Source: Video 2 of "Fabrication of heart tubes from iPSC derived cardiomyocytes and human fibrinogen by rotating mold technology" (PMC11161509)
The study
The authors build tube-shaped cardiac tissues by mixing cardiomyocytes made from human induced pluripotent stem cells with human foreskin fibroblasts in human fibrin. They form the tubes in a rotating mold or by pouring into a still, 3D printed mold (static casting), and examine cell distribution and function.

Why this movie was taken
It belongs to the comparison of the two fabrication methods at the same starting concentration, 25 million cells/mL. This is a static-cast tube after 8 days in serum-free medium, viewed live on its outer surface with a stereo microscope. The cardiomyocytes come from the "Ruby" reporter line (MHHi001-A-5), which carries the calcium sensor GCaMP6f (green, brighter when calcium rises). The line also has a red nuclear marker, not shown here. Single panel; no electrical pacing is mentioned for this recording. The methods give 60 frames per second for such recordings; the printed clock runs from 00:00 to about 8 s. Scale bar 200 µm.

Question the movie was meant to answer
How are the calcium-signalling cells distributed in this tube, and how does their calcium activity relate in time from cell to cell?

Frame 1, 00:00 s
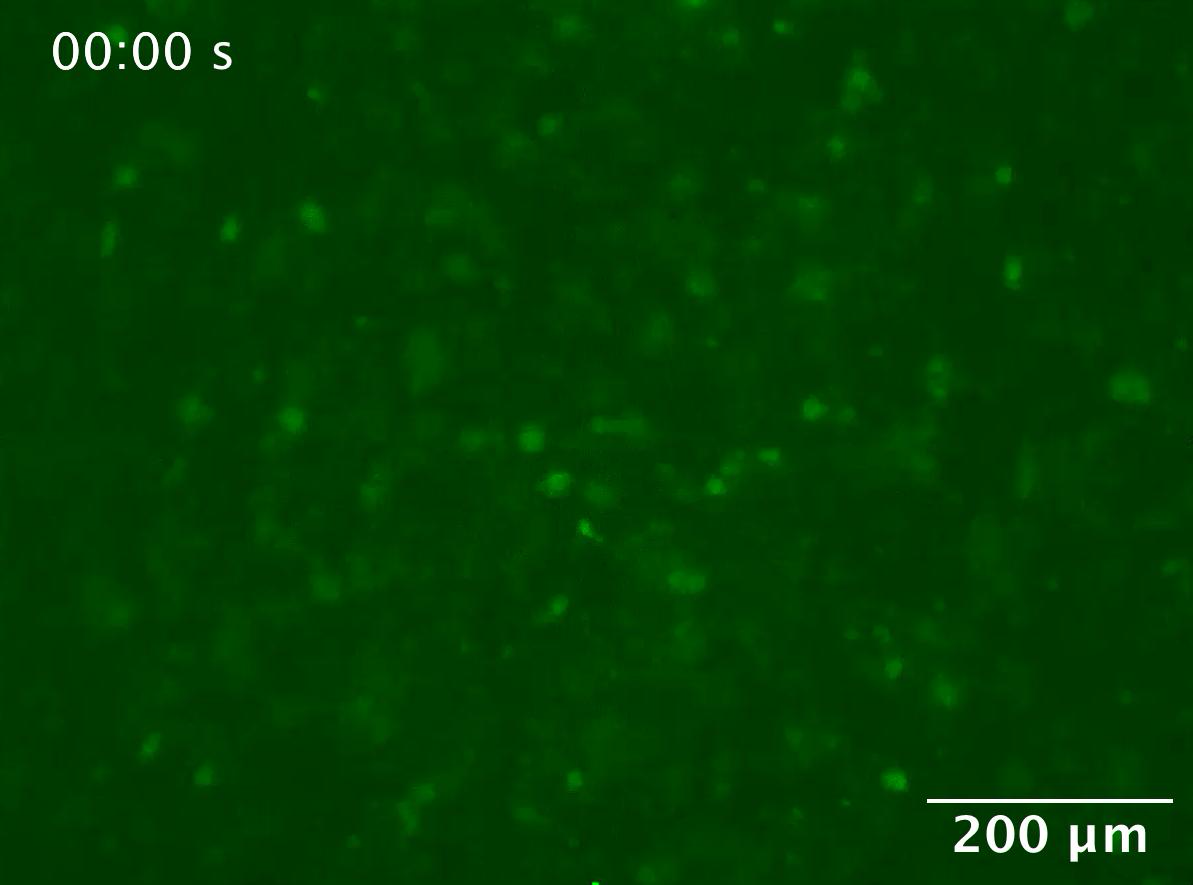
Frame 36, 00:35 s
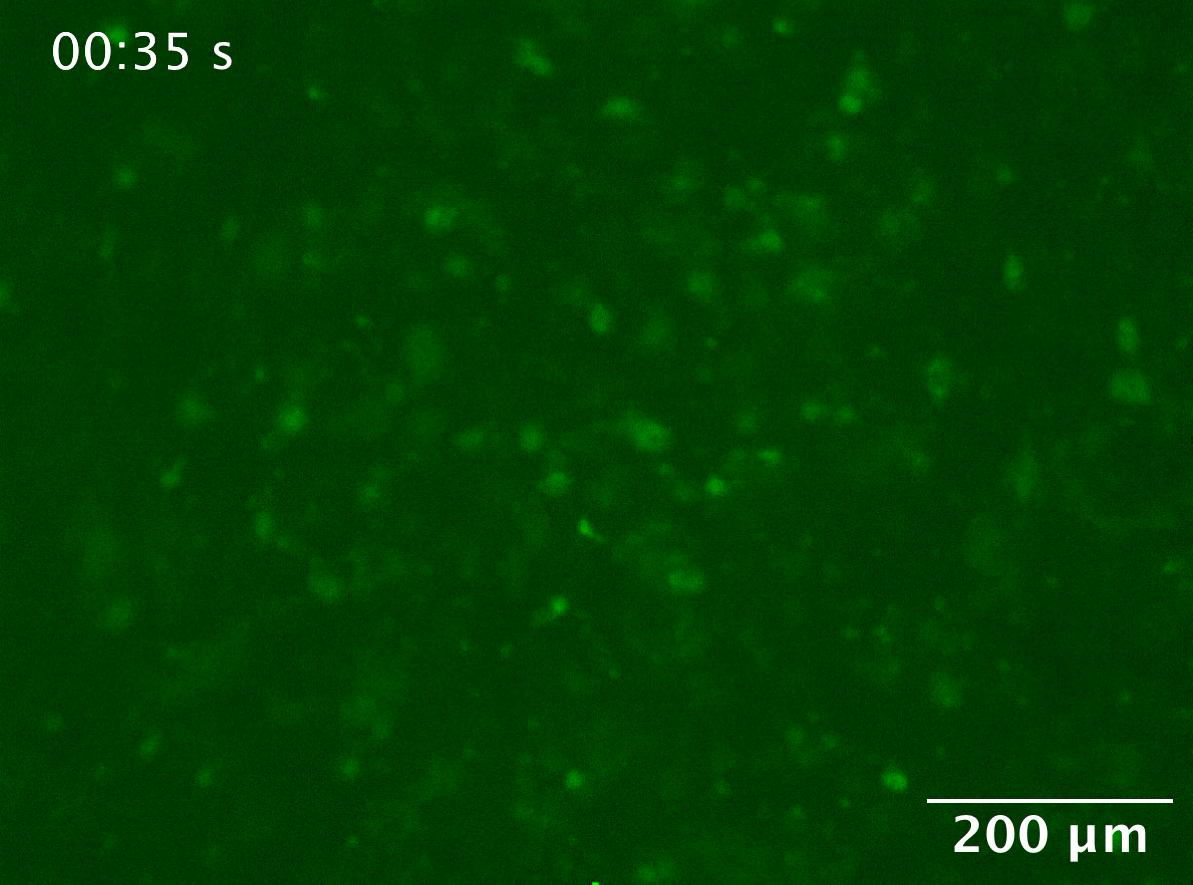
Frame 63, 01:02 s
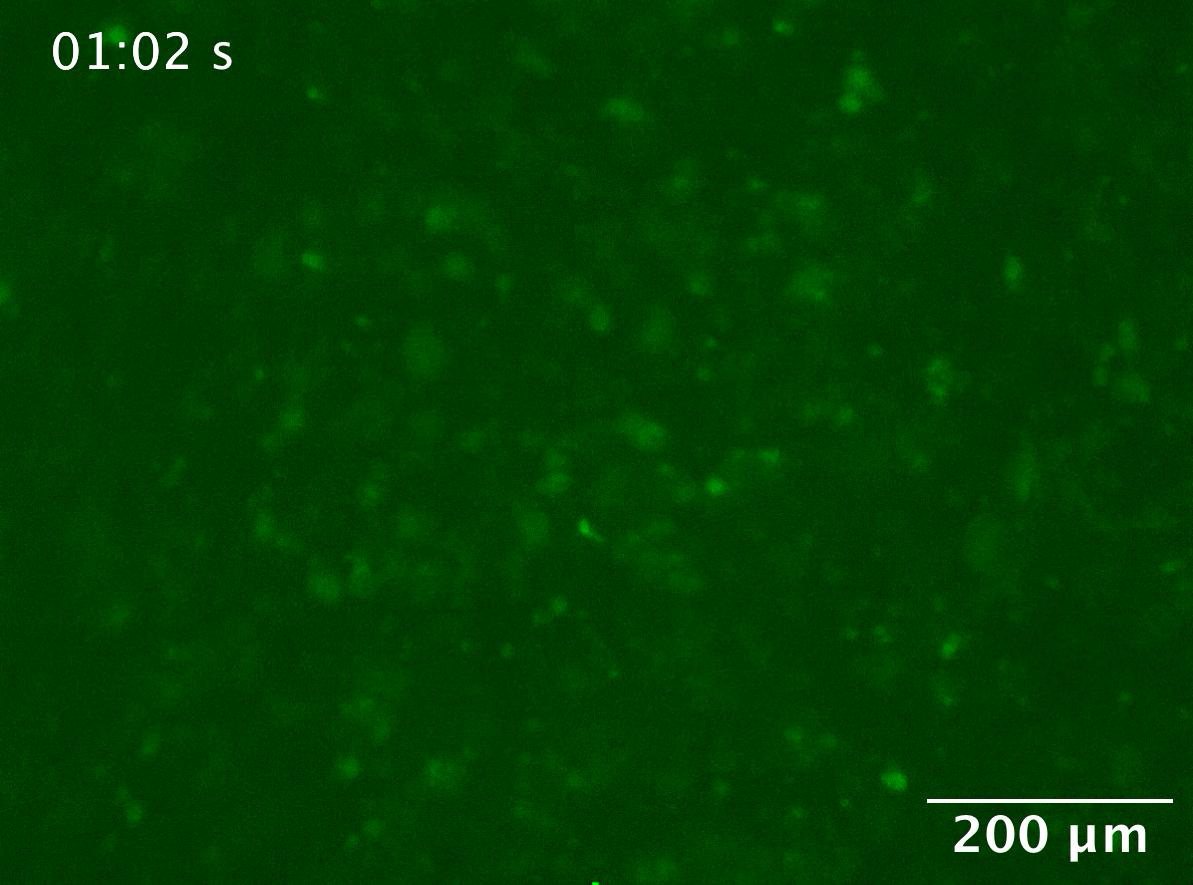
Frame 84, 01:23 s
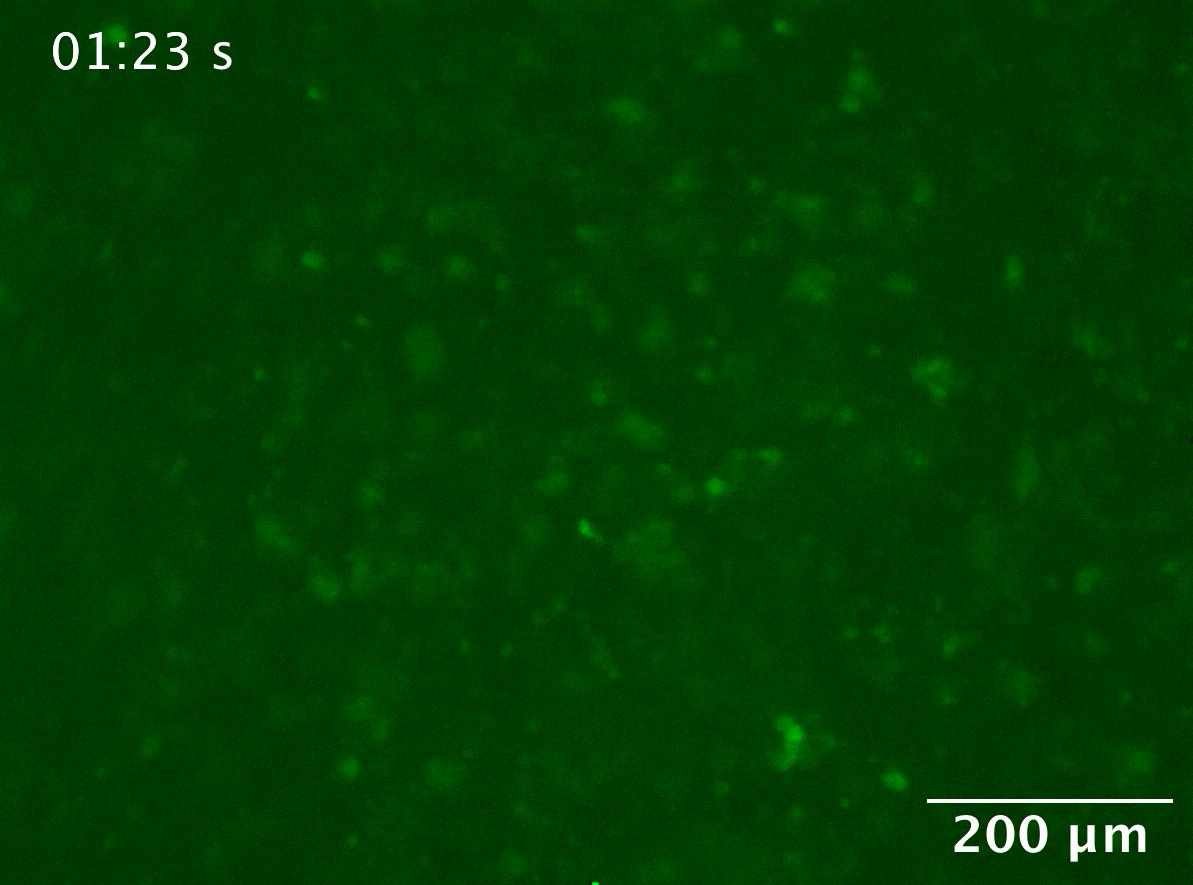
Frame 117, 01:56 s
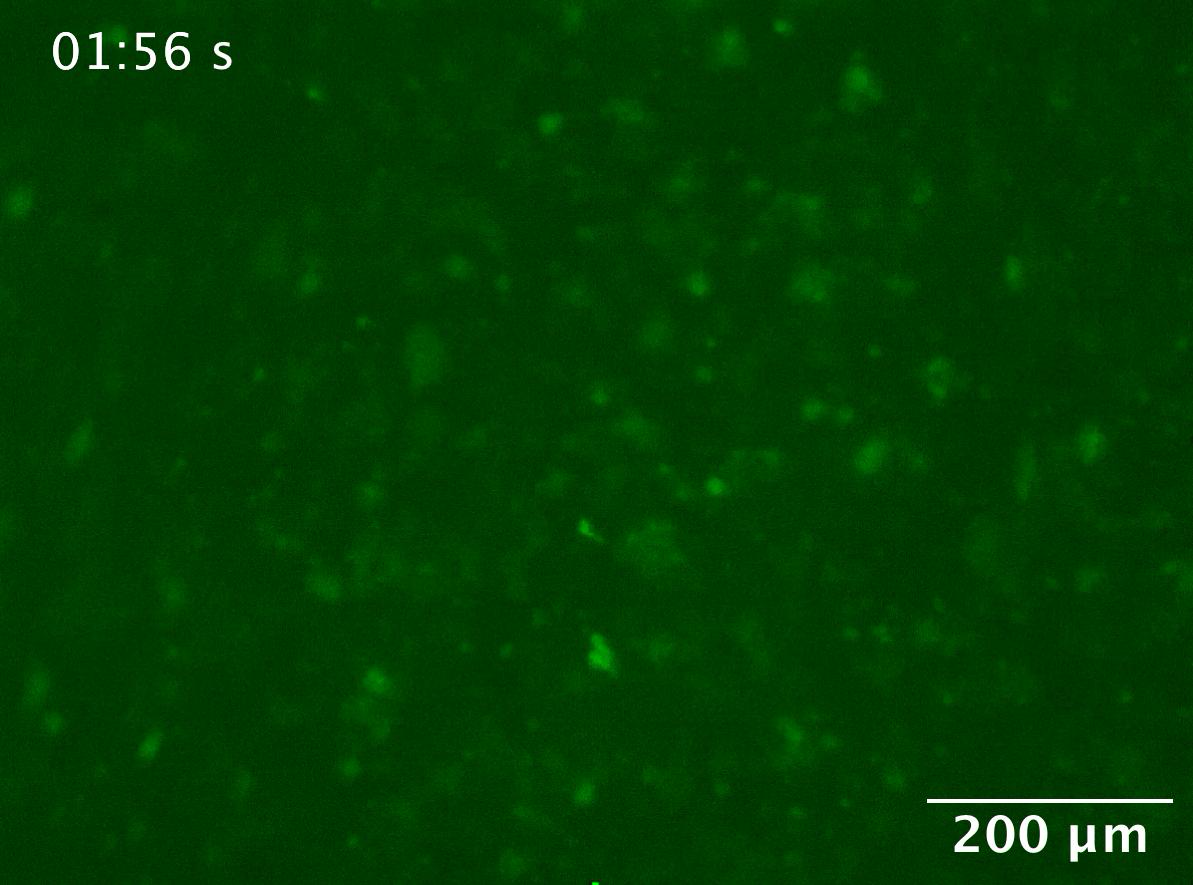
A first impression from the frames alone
The broad part is not silent: it lights after its compact end early on, but does not follow that end's later transient. The notes treated the broad part as possibly inactive. The sheets suggest otherwise. The compact end is lit at frames 1-15 and gone by about frame 29, just as the broad part (or a body overlapping it) becomes clearly brighter, staying so to about frame 57 before it fades. From about frame 229 to 305 the compact end fires strongly and the broad part hardly changes. If these are the same two cells, transmission may have worked once and failed once, as at a weak or intermittently blocked junction. A slow calcium wave inside one long cell, or coincidence between independent cells, also fits. Either way, a non-responding neighbour cannot be assumed inactive. There are only two episodes, and the early bright centroid lies slightly off the later broad part.

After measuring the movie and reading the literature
A separate overlapping cell, not the broad part
In this one cell group, the flash that seemed to pass from a compact heart-cell body into the broad body beside it is centred on a third bright object further along, while the broad body itself changed little in either of the two episodes.

The question is whether the broad body beside a compact cell lights up after it early on, yet fails to follow it later, as a weak electrical junction might. The deciding tests, a nuclear channel or depth stack in register with the movie, could not be run; what follows rests on position and timing in one cell group.

The sequence of flashes is real. The compact end is bright and fading at the first frame, another flash peaks beside it at about frames 29-47, and the compact end fires again at about frames 216-325. The identification does not hold. The compact end is at x601, y425 both times, the early flash is centred at x652, y435, and the broad body's steady ridge lies near x630-634, y424-427. The early flash is thus about 16 um from the broad body and 42 um from the compact end, overlapping the broad body in part. At the broad core brightness moves from 84 to 87 while the third object's core goes from 69 to 111; in the late episode the compact end's light has fallen to 0-1 at the core.

Some measurements go the other way. Pixels of the broad body outside both flashes rise 5-6 levels in both episodes, and one model assigns it 4.9 levels early and 2.2 late. Spill-over of blurred light is the simplest cause, but a weak early change remains possible. A strong transient like its neighbours' does not.

What is left is a compact cell fading as another object 42 um away starts to fire. At that spacing 49 of 314 tests in 92 pairs show such following, 15.6% against 15.3% by shuffling (p 0.44). A start by at least one of the seven active sites nearby is expected about 60% of the time. A looser test found a small excess among the nearest sites, 31.5% against 25.8%, where one cell can be counted twice. These group tests cannot rule out a link in one particular pair. The compact cell's first onset is unrecorded, and the picture refreshes only about every 10 frames. The rotating-mold movies are almost fully synchronous under the same tile measure but do not resolve cells.

The cause of the order, and whether the objects touch, are untested. The broad body may be a quiet cardiomyocyte, a damaged cell or something out of focus.

The paper already says that cells in static-cast tubes flash independently and plots four unrelated traces from this recording; independently paced or unsynchronized cardiomyocytes are known elsewhere. The finding is most likely a misreading caused by overlap in projection, and nothing new in biology remains.

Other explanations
1. Junction between compact end and broad part, working once and failing once: about 0.02. Against: no strong broad-core transient in 2 of 2 episodes. For: a change of up to about 5 levels early is not excluded.
2. Same idea, compact end to THIRD object about 42 um away: about 0.05. For: order and one failure fit. Against: no excess following at 40-60 px (49/314, p 0.44), chance about 0.6, long inferred lag. Two episodes, first onset unseen.
3. Slow calcium wave along one long cell: about 0.02. Against: no travelling peak through the broad core in the kymograph; late gain is zero by about x 630.
4. The third bright spot is an active part of the same cell as the static body: about 0.07. For: partial overlap (0.34) and small rise at the core. Against: ridge at x 630 stays in place; centroid displaced by about 20 px. Untestable without depth or nuclei.
5. Compression or drift making a false event: about 0.01. The event is about 40 levels over many updates; compression does limit timing.

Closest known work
Nearest: PMC11161509 (source, opened): same movie; already reports uncoordinated flashing of isolated cells. Left over: only the sorting-out of this one overlap, which is not a biological novelty.
PMC13271624 (opened passages): untreated GCaMP hiPSC cardiomyocytes have irregular, unsynchronized transients, improved by added connexin 43 channels. Same: asynchronous GCaMP6f transients. Differs: treatment experiment, no overlap issue.
PMC8178324 (opened passages): dispersed cardiomyocytes beat at their own spread of intervals, clusters synchronize. Same: individual rhythms. Differs: dish cells, beat tracking.
PMC12259345 (search abstract only, not opened): model of reduced gap-junction coupling, relevant only to the junction reading.

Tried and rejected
Broad part firing strongly early (core trace, profiles): rejected; a weak change is not. Template unmixing as proof of silence: rejected as partly circular. Lamp or bleaching change: field mean steady. Neighbour-driven firing in general: no excess in shuffle tests, though the looser test at 8-40 px gave 31.5% against 25.8%, where one cell can be detected twice. First cross-movie run stopped for memory, redone.

